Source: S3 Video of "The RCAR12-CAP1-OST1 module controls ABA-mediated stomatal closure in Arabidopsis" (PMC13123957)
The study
The authors work on Arabidopsis thaliana leaves and ask whether CAP1 (cyclase-associated protein 1, from a family of actin-regulating proteins) affects the actin cytoskeleton of guard cells, the paired cells around each stomatal pore, and how this relates to the drought hormone abscisic acid (ABA).

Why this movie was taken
It is one of three movies of guard-cell actin, from wild type (Col-0), the cap1-1 mutant and a CAP1 overexpressor. This one is the overexpressing line OE-CAP1 #23, crossed to carry Lifeact-GFP (green), which labels filamentous actin. The text cites it for normal conditions; the caption names no treatment. Rosette leaves of 3- to 4-week-old plants were kept in stomatal opening buffer and imaged by spinning disk confocal microscopy with a 60x oil objective. Single panel, 13 frames. The red clock runs from 0 to 24.001, about 2 units per frame; its unit is not printed, probably seconds. No scale bar is visible.

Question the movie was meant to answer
How are actin filaments arranged in guard cells of plants with extra CAP1, and how do they change over the recording?

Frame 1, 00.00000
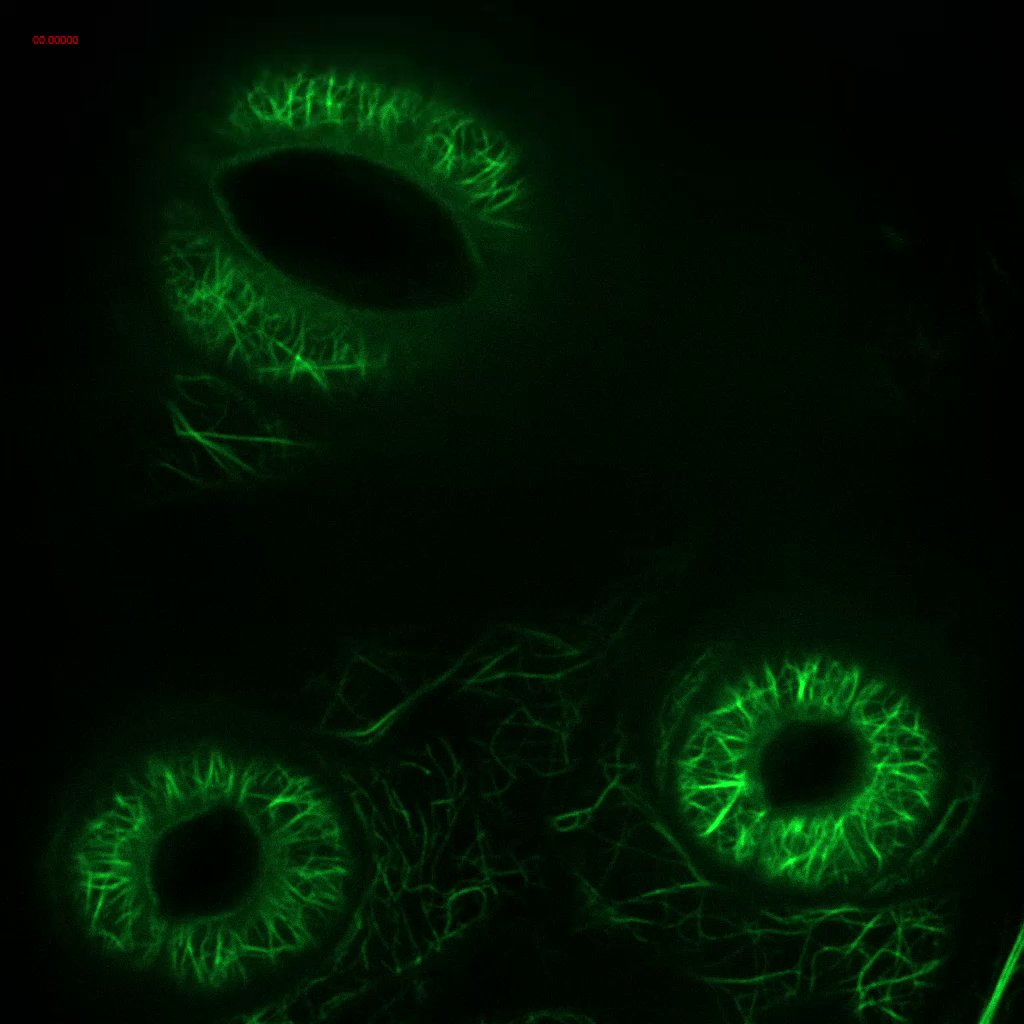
The guard cells of three stomata hold their cortical actin in mostly radial arrays, the arrangement associated with open pores in Arabidopsis. Each stoma is a pair of guard cells whose turgor sets the pore: ion and water uptake bows them apart, and ABA triggers solute loss and closure. In other work, closing guard cells lose radial filaments and gain lengthwise ones [PMC6600335]. CAP proteins, also from other work, help cofilin take filaments apart and recharge the released actin with ATP [PMC6888645, PMC5951797], so extra CAP1 could alter both filament arrangement and turnover.

Here, with opening buffer and no stated ABA, the two rounder stomata show Lifeact-labelled filaments fanning from the pore side toward the outer walls, many branched-looking or crossing, with a few brighter strands that are probably bundles. The large stoma has a wide, lens-shaped central opening, and its two guard cells differ: one is as radially ordered as the rounder stomata, while its partner has a tangled mesh crossed by lengthwise strands. The focal plane catches only part of their cortex, so that difference may be one of depth. Neighbouring pavement cells carry sparser, longer, variously oriented filaments. All three stomata look open, though the dark centre may partly be the space between the outer cuticular ledges. One frame cannot show turnover, nor, without wild type, a CAP1 effect.

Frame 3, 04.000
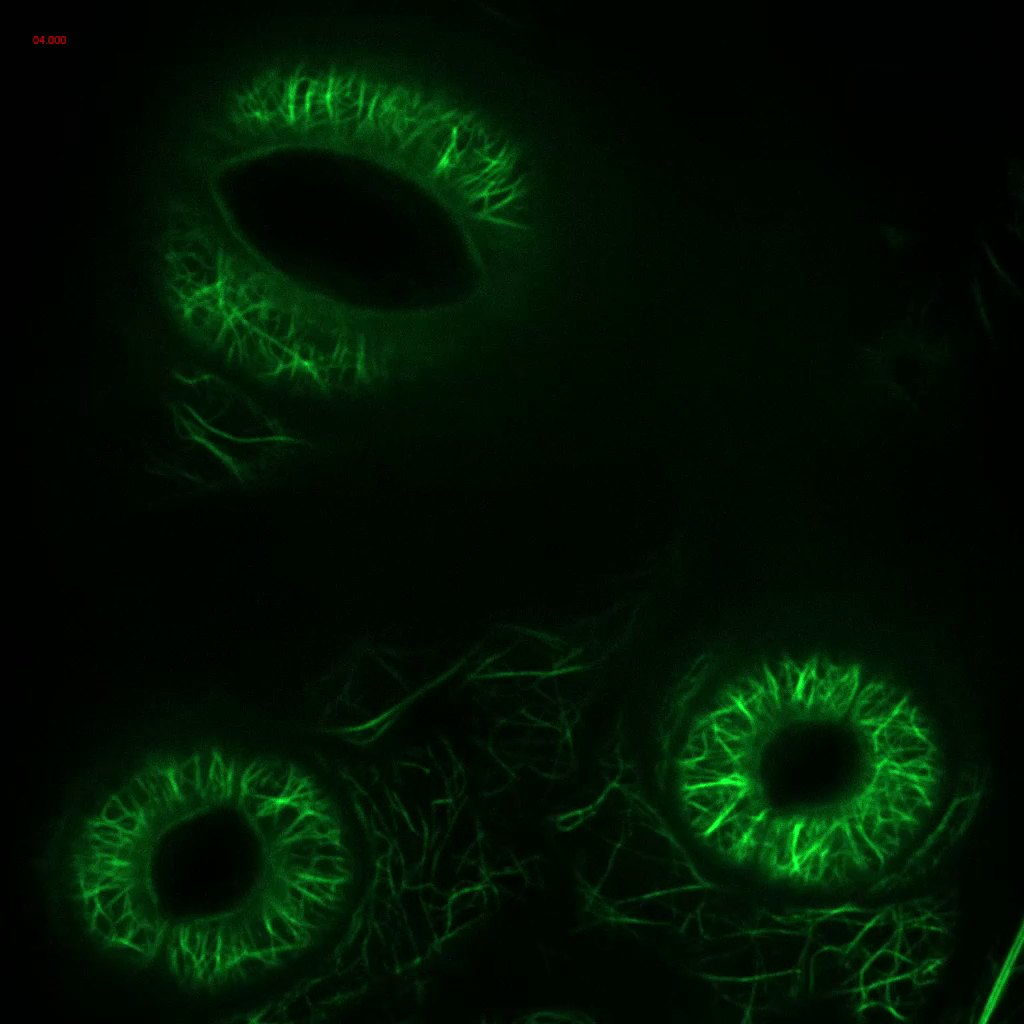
The guard cells keep their radial actin arrays while individual filaments within them rearrange, so the overall pattern appears to outlast many of the strands that make it up. In the more tangled guard cell of the large stoma, the lengthwise strand near its outer edge loses most of its extent and short transverse filaments stand out there. A second, oblique lengthwise strand meanwhile straightens and becomes more continuous, so lengthwise filaments are being both removed and formed. In open stomata of other plants of this species, lengthwise filaments are severed most often while radial ones tend to bundle [PMC6600335]. In the partner cell, a looped mesh near one end gives way to a bright, straighter strand, perhaps filaments zippering into a bundle. The thickest radial bundles of the brighter rounder stoma persist, suggesting bundles are more stable than fine filaments.

In the pavement cell next to the large stoma, a straight strand progressively bows, probably pushed or pulled by myosin-driven flow. Single cortical filaments in other Arabidopsis epidermal cells last only 15 to 20 s [PMC13280191], which fits this pace if the clock is in seconds. A slight focus shift is possible, so not every appearance or loss is turnover. The pores do not measurably change, and any CAP1 contribution still needs the wild-type comparison.

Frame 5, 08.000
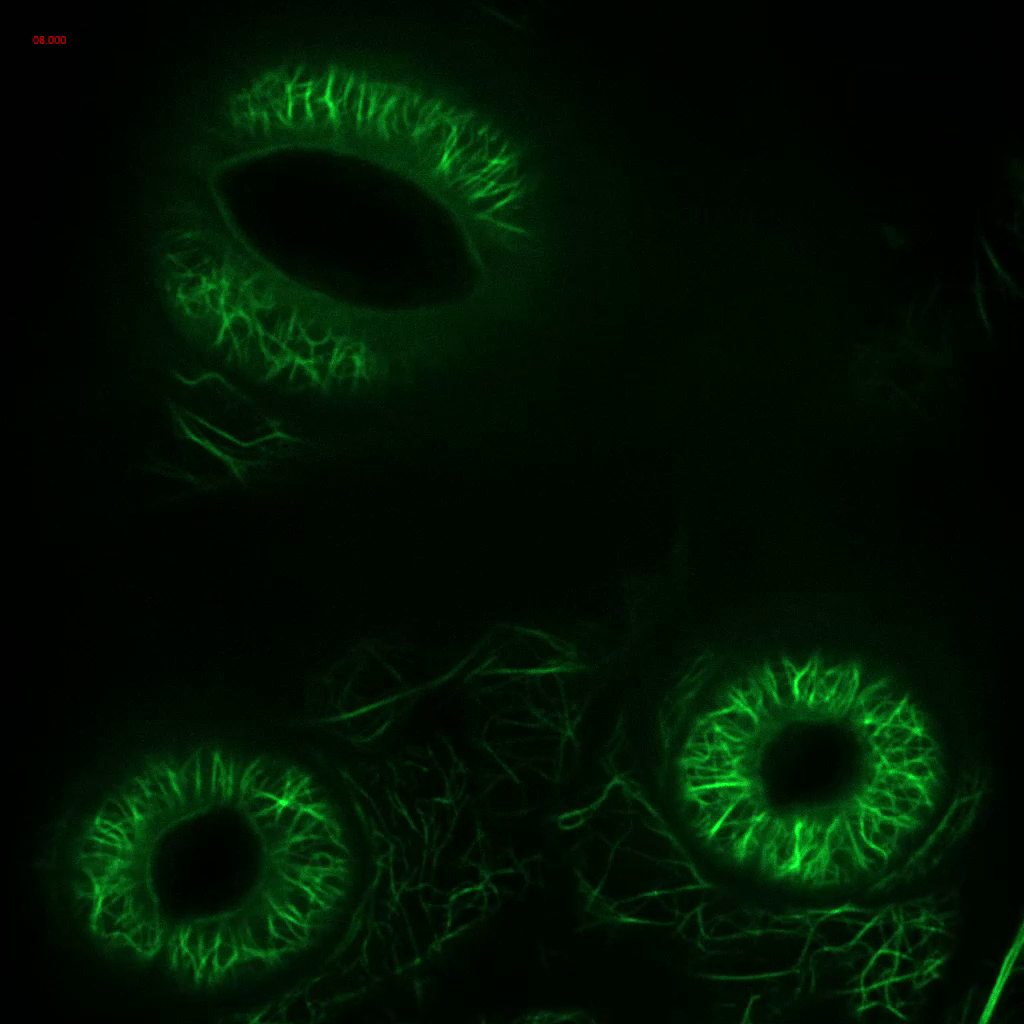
The guard cells keep remodelling filaments within a radial framework that holds, and bundles turn out to be less uniformly stable than I suggested. In the tangled guard cell of the large stoma, the oblique lengthwise strand that had just become continuous breaks up into short, curved and looped filaments, while in the partner cell the bright strand near one end dims among finer transverse filaments. Severing, unbundling or sliding out of focus could each explain this, though severing is the usual fate of lengthwise filaments in open stomata [PMC6600335]. In the brighter rounder stoma, thick radial bundles persist on one flank, although one of them dims, while the opposite flank becomes a finer, crossing mesh.

In the pavement cell beside the large stoma, the bowed strand now bends sharply and a neighbour becomes wavier, which fits buckling under myosin-driven forces. Between the two rounder stomata, paired strands separate and one straightens, probably by partial unzipping.

The pores stay the same size, so this turnover accompanies steady opening rather than movement. Whether extra CAP1 alters its pace remains undetermined.

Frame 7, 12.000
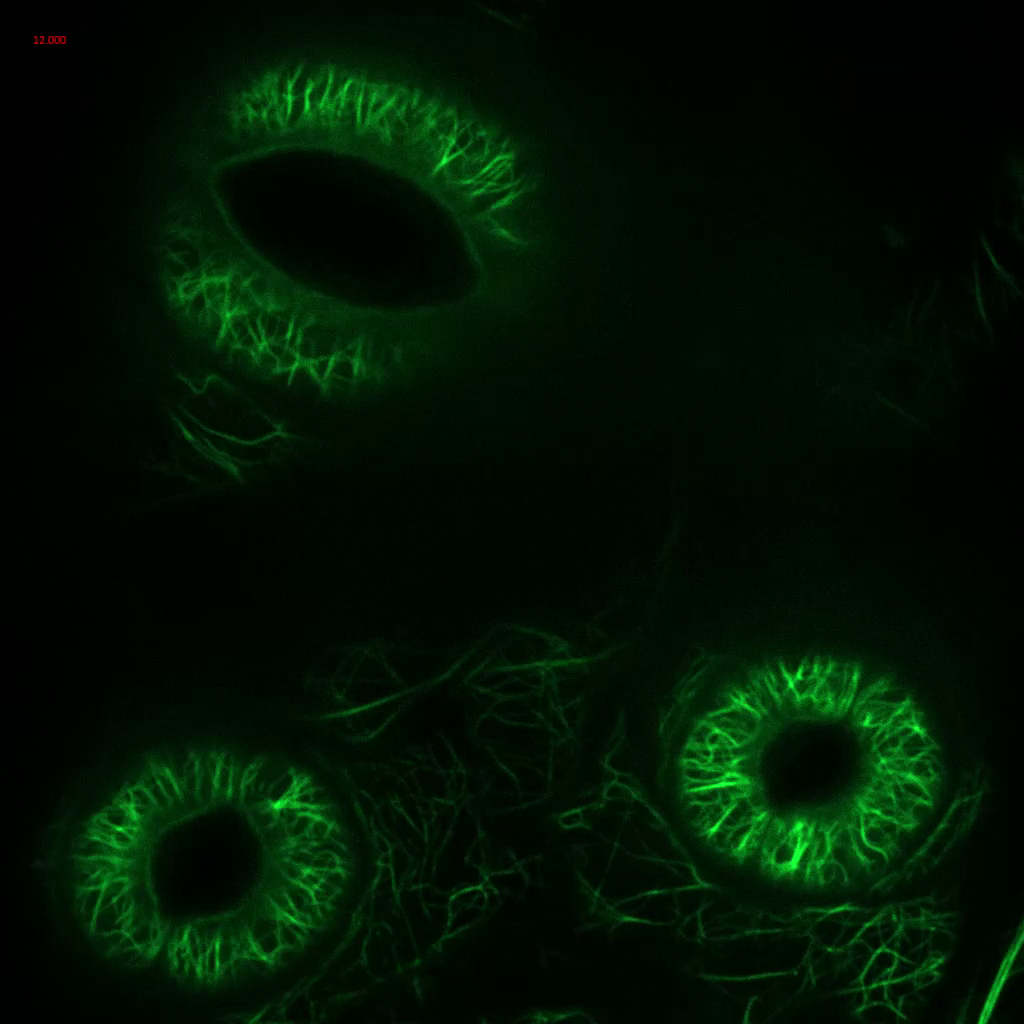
The guard cells go on reworking junctions between filaments while the radial framework holds. In the dimmer rounder stoma, a bright star-shaped crossing loses its arms on the pore side and becomes a fan, with strands splaying to the outer wall from a focus that stays almost in place. The poreward filaments could have been severed, swung round or zippered into the remaining arms. On the far flank of this stoma, wavy strands skirting the outer edge give way to more radial ones, so local disorder can resolve without any change in the pore. In the brighter stoma, a compact bundle opens into a small loop, probably by partial unbundling, yet neighbouring thick bundles persist.

The large stoma loses the looped filaments near one end of its mesh, leaving straighter, crossing strands. In the adjoining pavement cell, the sharply bent strand relaxes into a smooth arc while its wavy neighbour kinks further. This fits fluctuating forces, probably from myosin, better than steady pulling one way.

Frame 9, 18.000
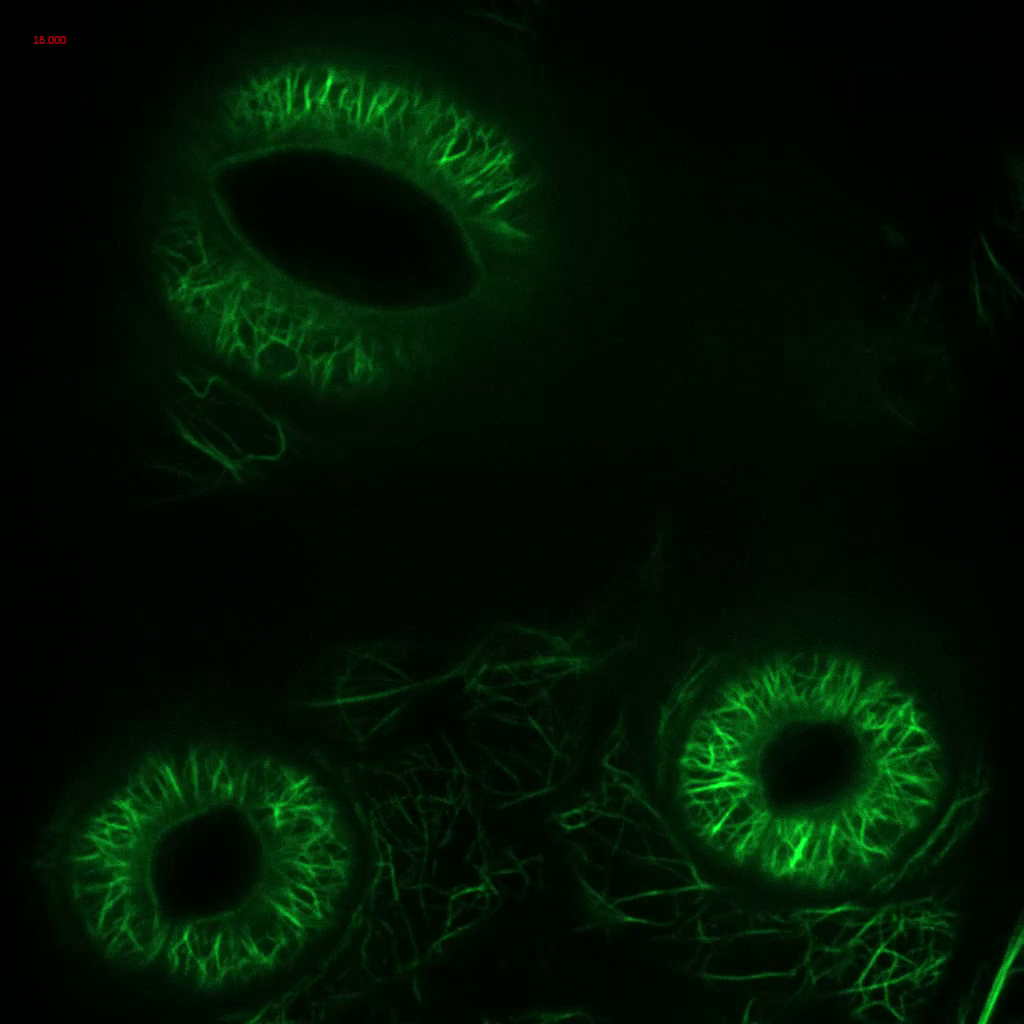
The guard cells keep bundling and unbundling filaments reversibly inside a stable radial framework. By clock 16, the small loop that opened from a compact bundle in the brighter rounder stoma narrows and closes into one bright strand, which fits re-zippering better than disassembly. Across the pore, a forked bright strand gives way to finer radial filaments, while the thick bundles on one flank persist again. In the dimmer stoma, the bright fan dims as some of its arms thin out, but its focus beside the pore survives, so this junction lasts longer than the filaments meeting at it.

In the tangled guard cell of the large stoma, a round actin ring takes shape within the mesh and sharpens. It may outline an organelle, perhaps a chloroplast, or be a filament bent on itself; neither is labelled. In the adjoining pavement cell, the arc becomes a hairpin: its old inner arm fades, and the bent end now reaches toward the neighbouring bundle, perhaps joining a faint side branch from it, probably under myosin or streaming forces.

The pores stay unchanged, so this remodelling still does not accompany detectable stomatal movement.

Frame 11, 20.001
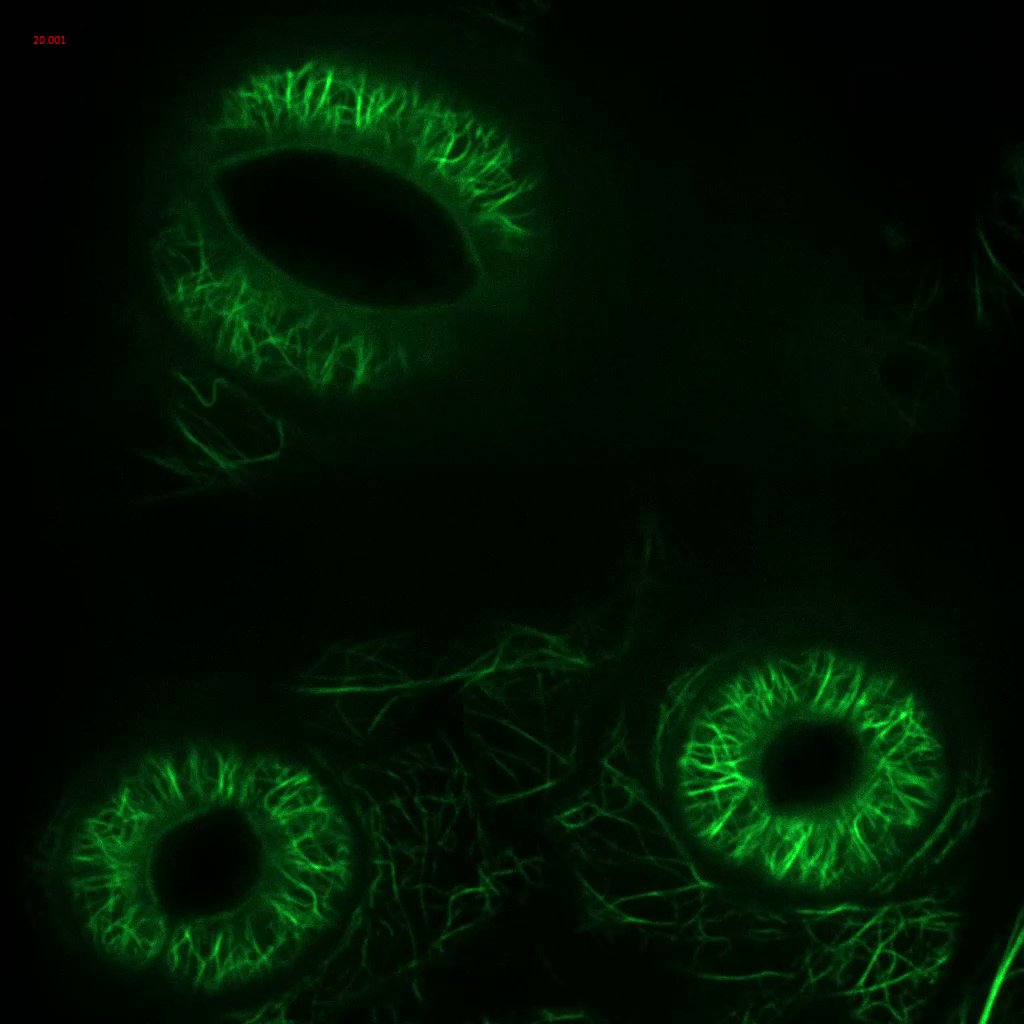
The guard cells dismantle conspicuous local structures while the radial framework survives. In the large stoma, the actin ring opens into separate arcs and then vanishes among short, crossing filaments. If it enclosed an organelle, either the cage came apart or the organelle moved, though a small focus change could also hide it. Along most of this once tangled cell, the filaments now run more nearly radially than at the start, as expected if lengthwise filaments are selectively lost in open stomata [PMC6600335]. In the dimmer rounder stoma, the long-lived fan finally breaks up into curved and looped strands without a shared focus. In the brighter stoma, the compact bright strand holds at first, then loosens into finer radial filaments. If it is the re-zippered strand, this second opening supports reversible bundling.

In the pavement cell beside the large stoma, the hairpin's lower arm joins the neighbouring bundle firmly, as if captured or crosslinked, while the wavy strand above buckles into a deeper U. That fits compression by myosin or streaming.

The pores remain unchanged, so remodelling is still uncoupled from visible movement.

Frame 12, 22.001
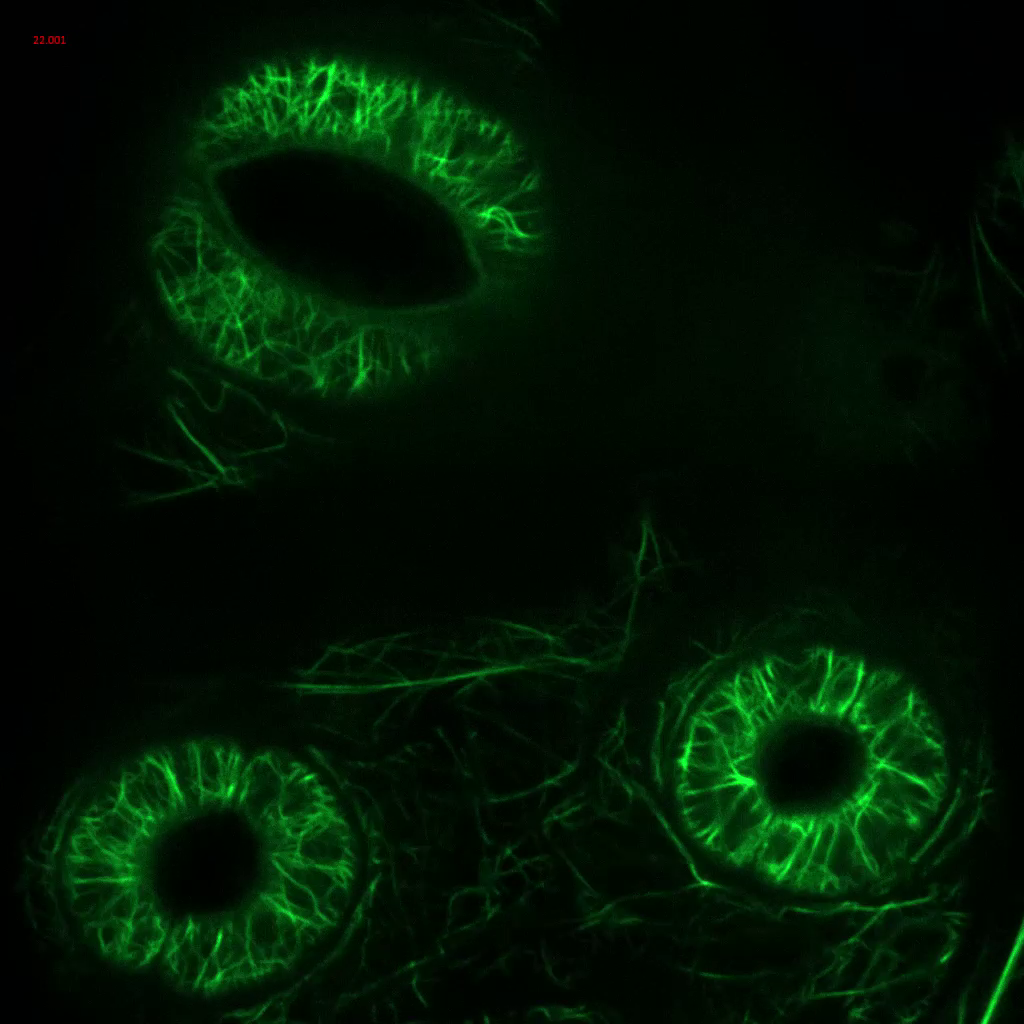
The guard cells probably did not remodel this much in 2 clock units. The focus seems to have moved deeper, exposing another level of the same actin system. All three stomata change together, the thin outer rim seen around the dimmer stoma's pore, probably its cuticular ledge, disappears, the pavement cells' surface mesh fades, and strands appear along cell borders and around the rounder stomata.

At this level, the brighter rounder stoma has fewer, thicker radial strands, several converging beside the pore and splaying toward the outer wall. The radial order therefore extends below the outermost cortex. Rounded dark gaps between strands probably mark chloroplasts or vacuole lobes, neither of which is labelled. In the large stoma, one guard cell keeps radial order close to that of the rounder stomata while its partner still has a crossing mesh. Because the two cells differ at both levels, depth alone explains the mesh less well.

In the pavement cell beside it, the U-shaped strand persists and the hairpin stays joined at its bend, but its lower arm dims and stops short of the bundle in this plane, which need not mean detachment. The pores look at most a few percent narrower, all at once, as a deeper section would give, arguing against stomatal movement.

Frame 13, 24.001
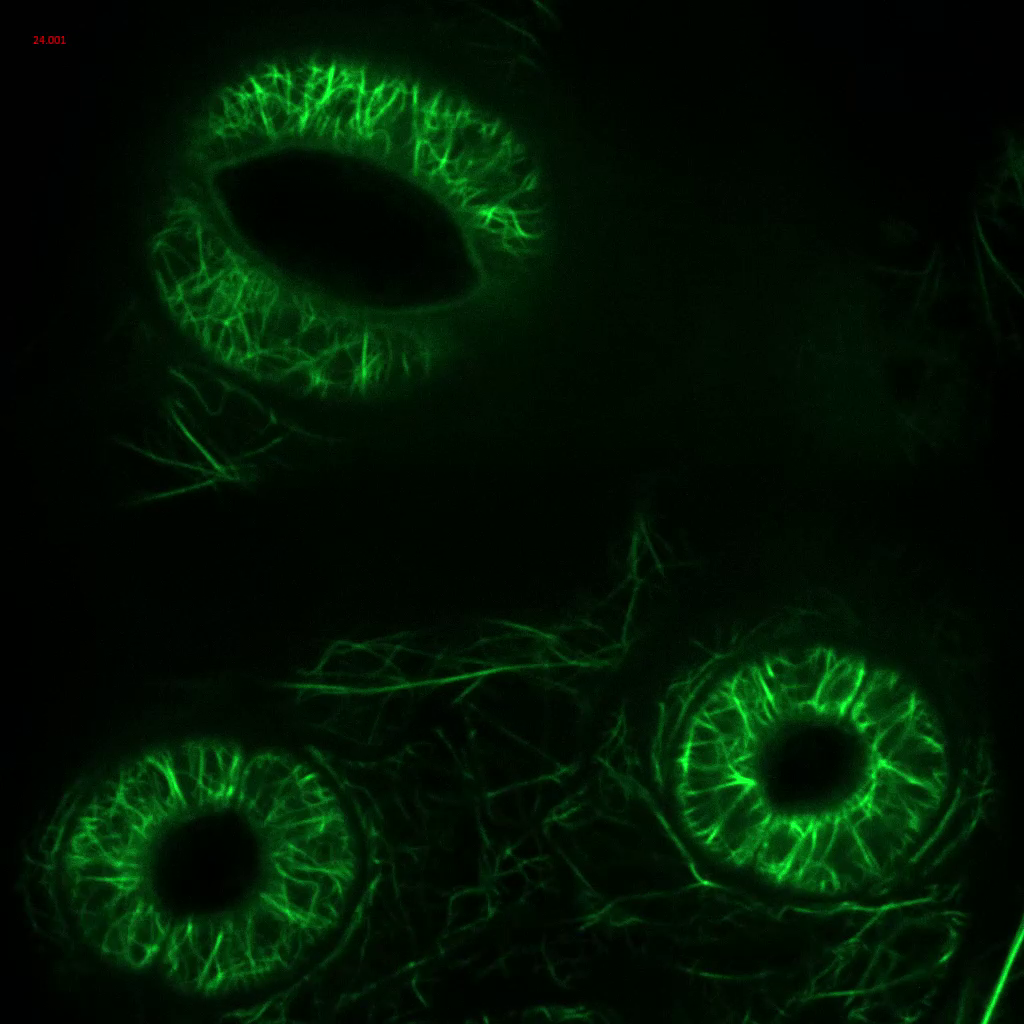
The guard cells keep their radial framework to the end while individual strands still splay and straighten. The focus seems to hold this time, so the changes read more safely as remodelling. In the large stoma, a bright hooked strand near one end splays into crossing filaments, probably by unbundling, and a straight transverse strand lengthens or sharpens farther along the same cell. The brighter rounder stoma keeps its thick bundles and convergence points beside the pore.

In the adjoining pavement cell, the hairpin loses its bend, leaving two separate arms, and the lower arm straightens. Severing at the bend is plausible: in other Arabidopsis epidermal cells, myosin XI buckles filaments, and losing it reduces severing [PMC13280191]. The curve could also have left focus.

The pores stay open. Stomatal movements usually take minutes, so about 24 seconds, if that is the unit, could not link this turnover to aperture. A CAP1 effect still needs the wild-type and mutant movies.

